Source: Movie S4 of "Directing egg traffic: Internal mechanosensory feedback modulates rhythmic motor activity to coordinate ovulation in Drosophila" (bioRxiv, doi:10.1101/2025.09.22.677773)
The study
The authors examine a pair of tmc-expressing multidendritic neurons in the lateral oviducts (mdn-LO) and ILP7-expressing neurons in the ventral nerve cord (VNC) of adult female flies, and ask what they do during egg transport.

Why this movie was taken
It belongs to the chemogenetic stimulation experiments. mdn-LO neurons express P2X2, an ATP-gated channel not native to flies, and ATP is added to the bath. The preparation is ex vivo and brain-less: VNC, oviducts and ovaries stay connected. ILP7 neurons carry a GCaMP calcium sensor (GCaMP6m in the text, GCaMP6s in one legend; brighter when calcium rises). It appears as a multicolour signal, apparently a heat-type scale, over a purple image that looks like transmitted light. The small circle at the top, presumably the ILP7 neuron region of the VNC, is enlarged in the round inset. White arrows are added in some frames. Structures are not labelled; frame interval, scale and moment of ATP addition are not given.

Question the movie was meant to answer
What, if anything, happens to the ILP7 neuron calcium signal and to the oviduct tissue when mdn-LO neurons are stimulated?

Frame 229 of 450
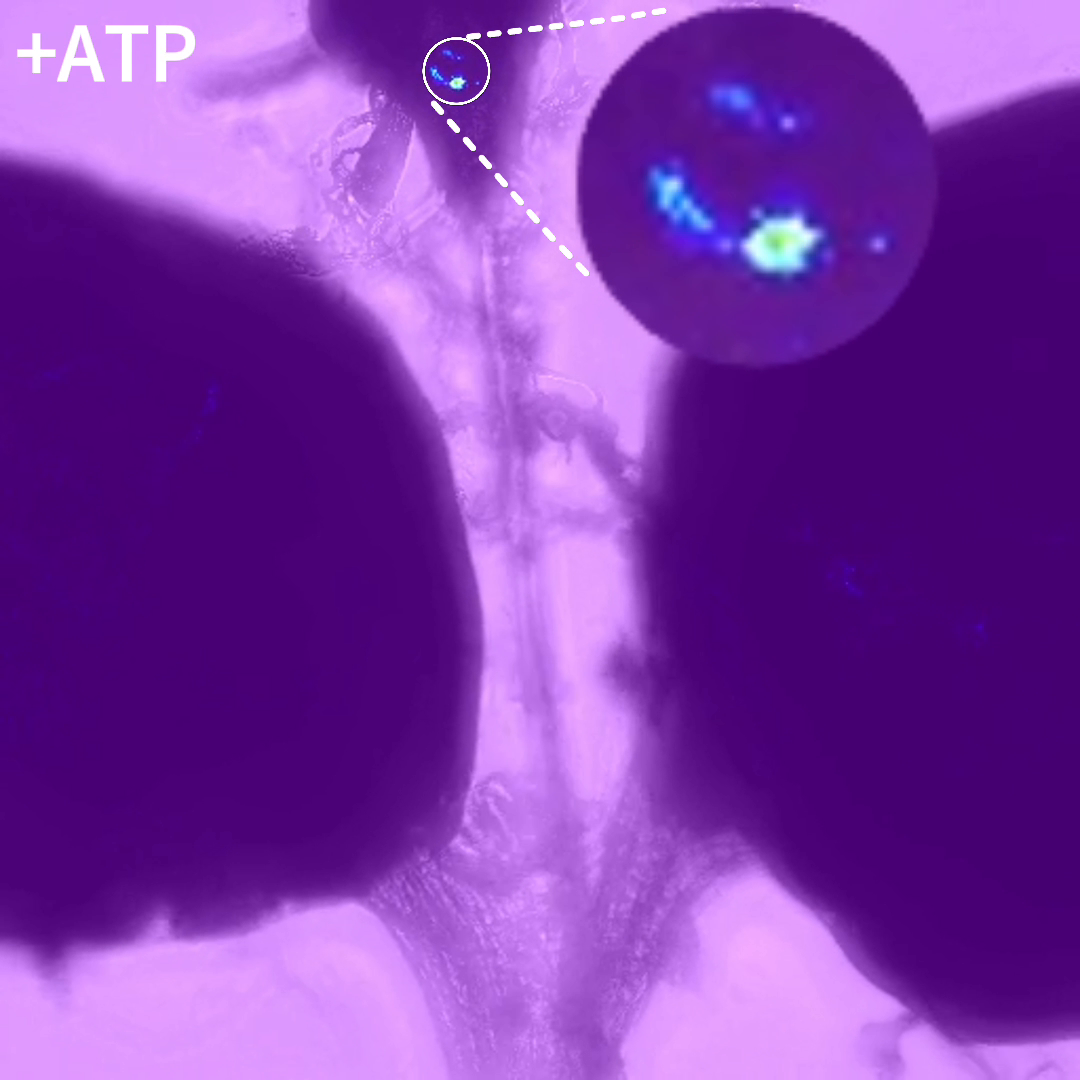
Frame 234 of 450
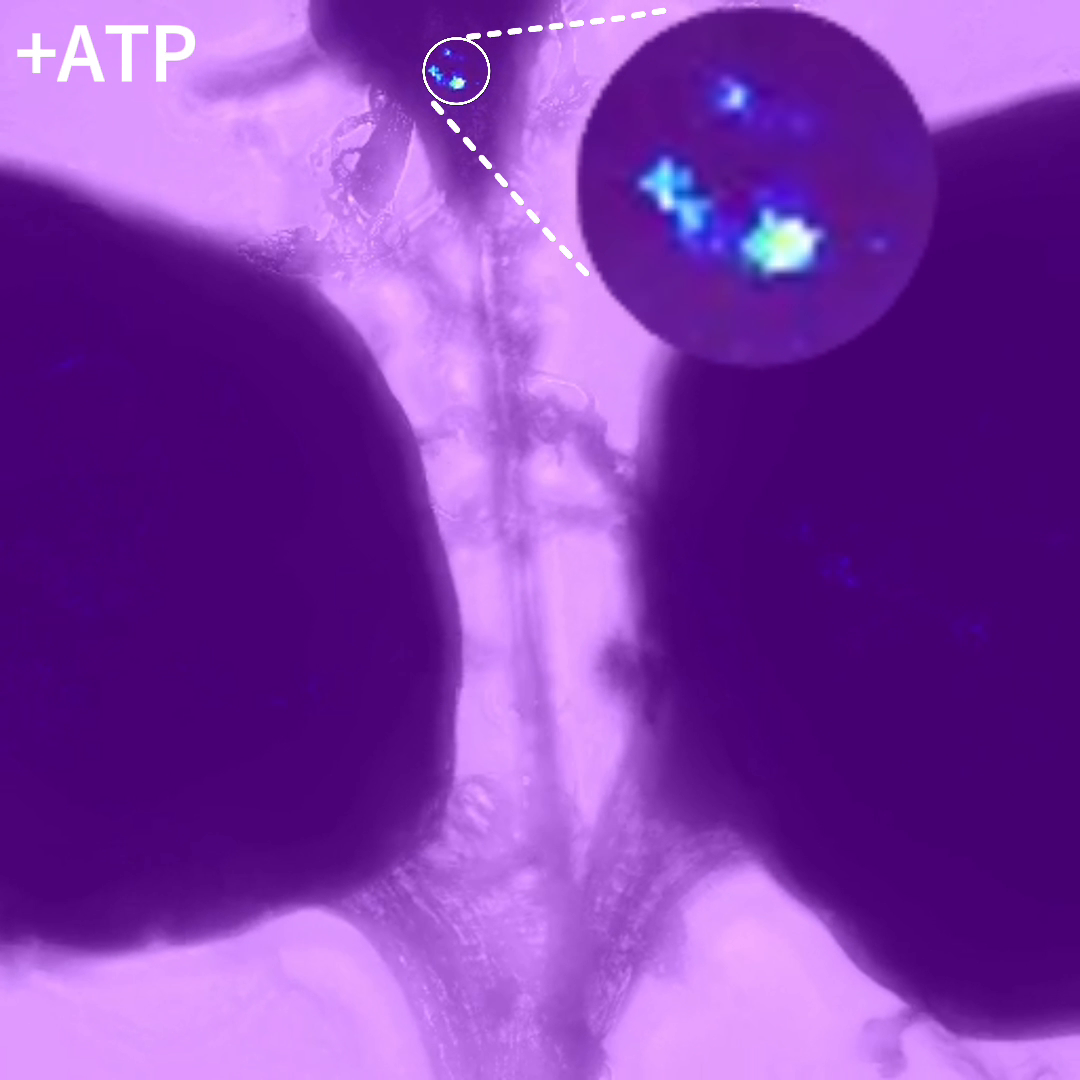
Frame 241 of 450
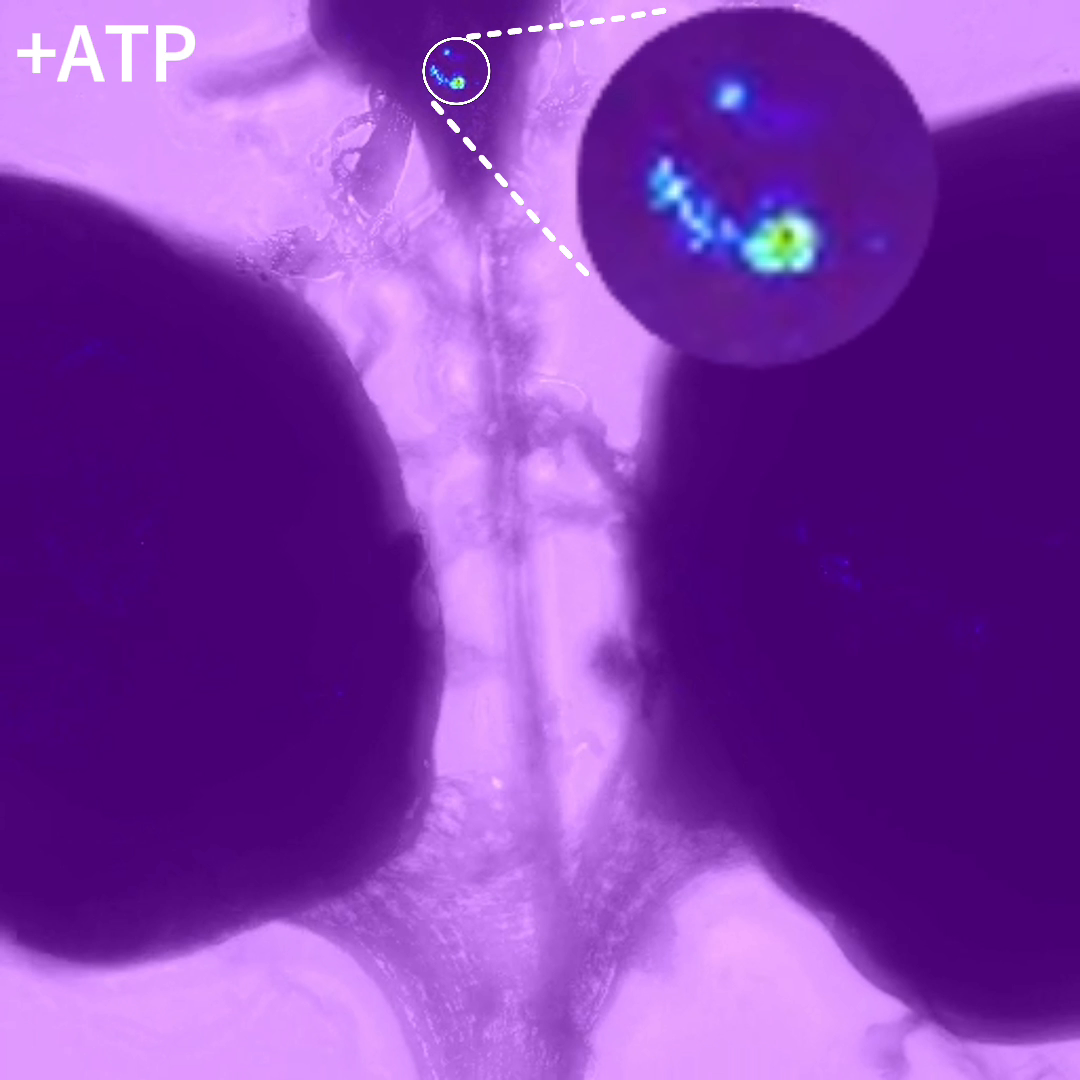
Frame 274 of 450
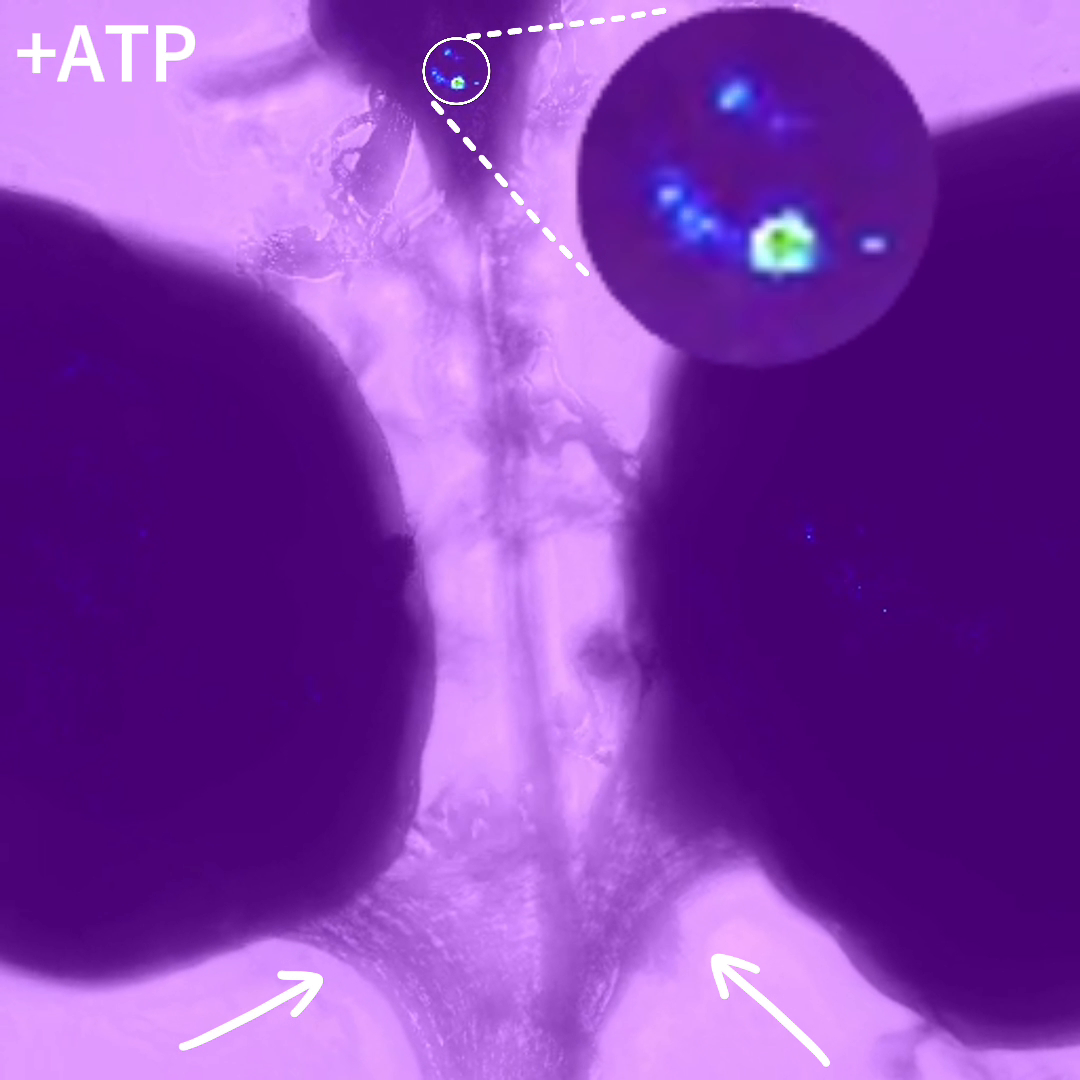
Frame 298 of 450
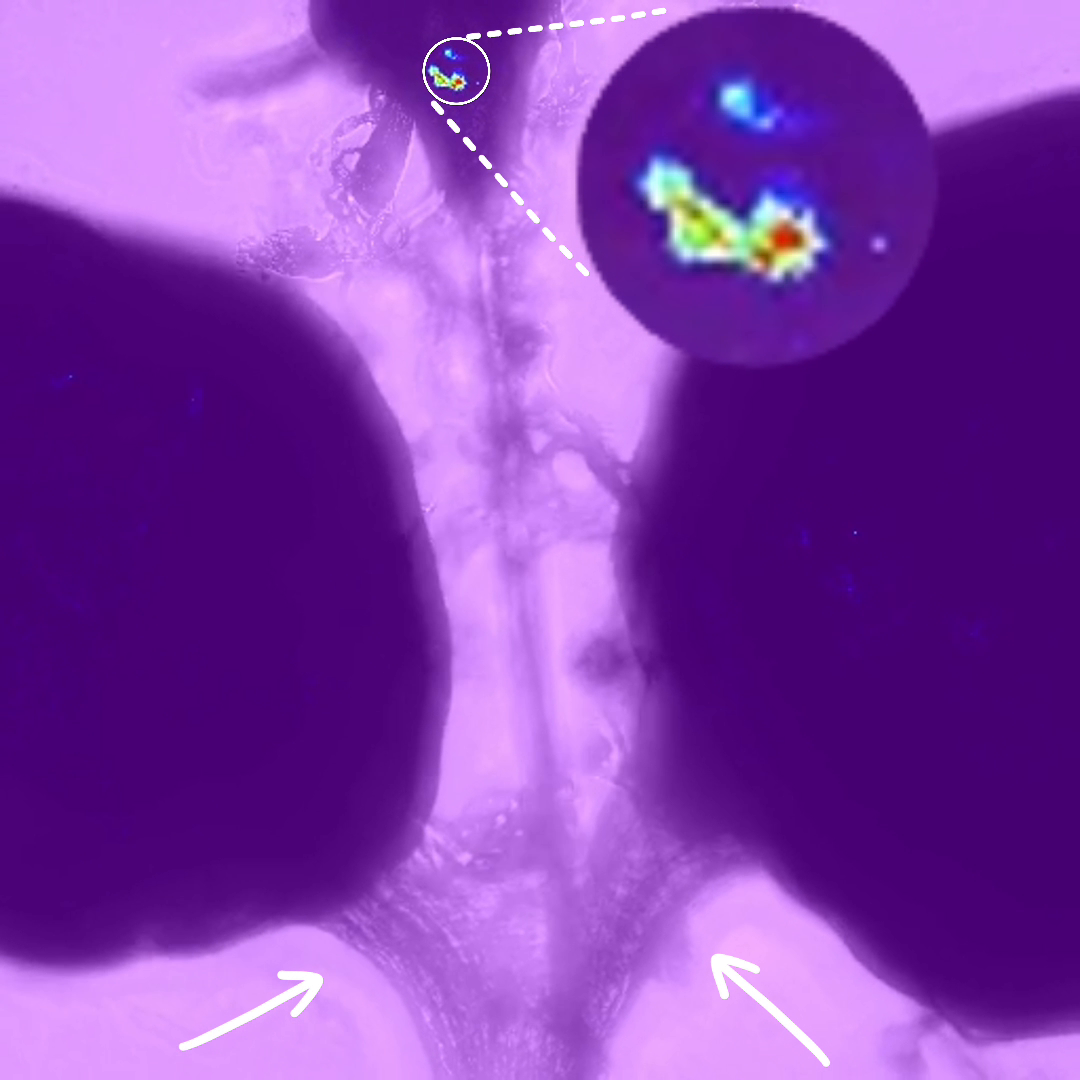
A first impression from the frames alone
Oviduct and ovary tissue moves about 55 frames before the strong ILP7 calcium rise. Frames: from about frame 231, soon after the +ATP label, the ovary swings away from the midline and its oviduct arm spreads. The two main ILP7 sites show only a small, fading gain until about frame 285. If ILP7 motor output drove the tissue, calcium should lead. Inference: stimulated mdn-LO endings may act on the duct locally (peripheral transmitter release, or a loop that bypasses the imaged ILP7 cells), ATP may act on muscle or sheath directly, or adding fluid may have pushed a loose ovary. The weak early gain in the neighbour could also be enough output. The first movement is outward with a wider arm, which looks more like relaxation or pulling than contraction.

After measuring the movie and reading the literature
Oviduct shifts before neuron response; cause untested
In one fly preparation, the ovary and oviducts slid sideways about 55 movie frames before the egg-duct motor neurons lit up after ATP was added, perhaps because of the added fluid, and no control movie exists to tell this from a real muscle response.

What cannot be decided comes first. The movie is one preparation with one ATP addition. Cause needs tissue tracking after vehicle, after ATP without P2X2, and with the nerve cut. None of the three other movies opened shows this, and the paper's controls read ILP7 calcium only.

Within this one movie the order is real. The label appears at frame 224, the tissue jolts both ways at 225-228, and the left ovary leaves baseline at 231, ending about 57 px outward. The VNC does not move. All 3 visible ILP7 sites begin their sustained rise at 286-288, about 55 frames later. One site shows a small early gain, passing threshold 3 frames after movement, so weak early ILP7 output is not excluded.

I first argued that the swing is no contraction because both arms shift the same way. That failed a check. The five measured regions move in nearly the same proportions in the swing, the later twitches, the slow swings and even before ATP (cosine 0.976-0.996). Geometry therefore does not separate a push from muscle. What remains for a fluid effect is the timing of the jolts, the bolus of 10 uL into 90 uL, and ovaries moving apart, whereas published scoring of contraction requires them to come together. I put it at 45%. A direct effect of ATP is also possible; Methods imply about 10 mM and the legend 1 mM.

Against a single push, fast alternating twitches build up before the calcium rise. Left-arm alternation exceeds all 96 pre-label windows in 14 of 21 windows starting at 247-277, and 10 of 26 single steps exceed the largest earlier step. The right ovary shows none (0 of 21). The twitches may be myogenic, an ATP effect, or action of mdn-LO outside the imaged ILP7 cells. They might instead feed the ILP7 rise: Fig 6H shows ILP7 calcium changing with egg position.

The large slow swings cross threshold at 297-298 in 6 of 6 settings, after calcium onset, but the smoothed turn is at 288, level with it. So the authors' order is compatible with the slow swings, not proven. Later calcium and position show no locked relation.

The paper reports the calcium rise and contractions, not this order. Nearest known work describes myogenic and mechanically coupled oviduct movements. New is only the order in one preparation. It shows that this movie alone cannot establish that ILP7 starts all oviduct motion; it does not show that mdn-LO acts locally.

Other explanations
1) Local or ILP7-bypassing action of mdn-LO, about 20%. For: movement and twitches precede ILP7; GRASP contact with ILP7 in the ovary panel, Fig 5H, and tmc-to-tdc2 contact in the VNC. Against: trans-Tango reports no second-order neurons in the oviduct (silent on muscle); first movement is outward.
2) Direct, P2X2-independent effect of ATP on muscle or sheath, about 15%. For: Methods imply about 10 mM final, legend 1 mM; ATP binds calcium and magnesium (established chemistry). Against: no tissue control; the ILP7 controls were silent, which does not test muscle.
3) Weak early ILP7 output or unimaged ILP7 cells, about 12%. For: small B gain at 234-246. Against: B passes 4 SD at 234, after movement at 231; A does not rise. A 3-frame gap and an 8-bit heat display cannot exclude it.
4) Spontaneous myogenic activity coinciding with addition, about 8%. For: isolated tracts contract alone; pre-label motion has the same mode. Against: 223 pre-label frames span only about 14 px.
5) Stage drift or focus: rejected, VNC still.

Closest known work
Nearest: PMC1526757 (opened by keyword): isolated Drosophila tracts show myogenic rhythms, and gradual oviduct movements from mechanical coupling are separated from 1-2 s contractions. Same: movement without central command. Left as new: only the order of tissue movement against ILP7 calcium after ATP, in one preparation.
PMC11327148 (opened by keyword): a subset of aminergic neurons drives lateral oviduct contractions, scored as DEcreased ovary distance and separated from random movement. Differs: other cells; distance increases here.
PMC10917510 (opened by keyword): activating octopamine-receptor-expressing neurons drives lateral oviduct contraction. Differs: not mdn-LO, no ILP7 timing.
PMC10713638 and PMC6192984: seen in searches only.

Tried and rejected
Rejected after checking: 'same-direction shift shows it is not contraction'; the same mode holds in all epochs. Narrowed: 'slow swings start only after calcium'. Threshold crossing is 297-298, but the smoothed turning point is 288, level with calcium onset at 286-288, and the swing could be a recoil of the same slow motion. Frame repeats removed. Stage drift rejected. Phase correlation in windows with drawn overlays locks to the overlay, as do near-static windows; edges and dense flow used instead. First width metric followed internal texture, replaced. After frame 305, calcium and position have no locked relation: zero-lag correlations 0.21/0.30/0.03 within the shift null; best lag for B 0.48 equals its null 95%. Twitches: right ovary shows none above baseline (0 of 21), and left-arm windows near 271-285 overlap the last frames before calcium onset. Scan jitter rejected, VNC still. Conversion to seconds dropped.

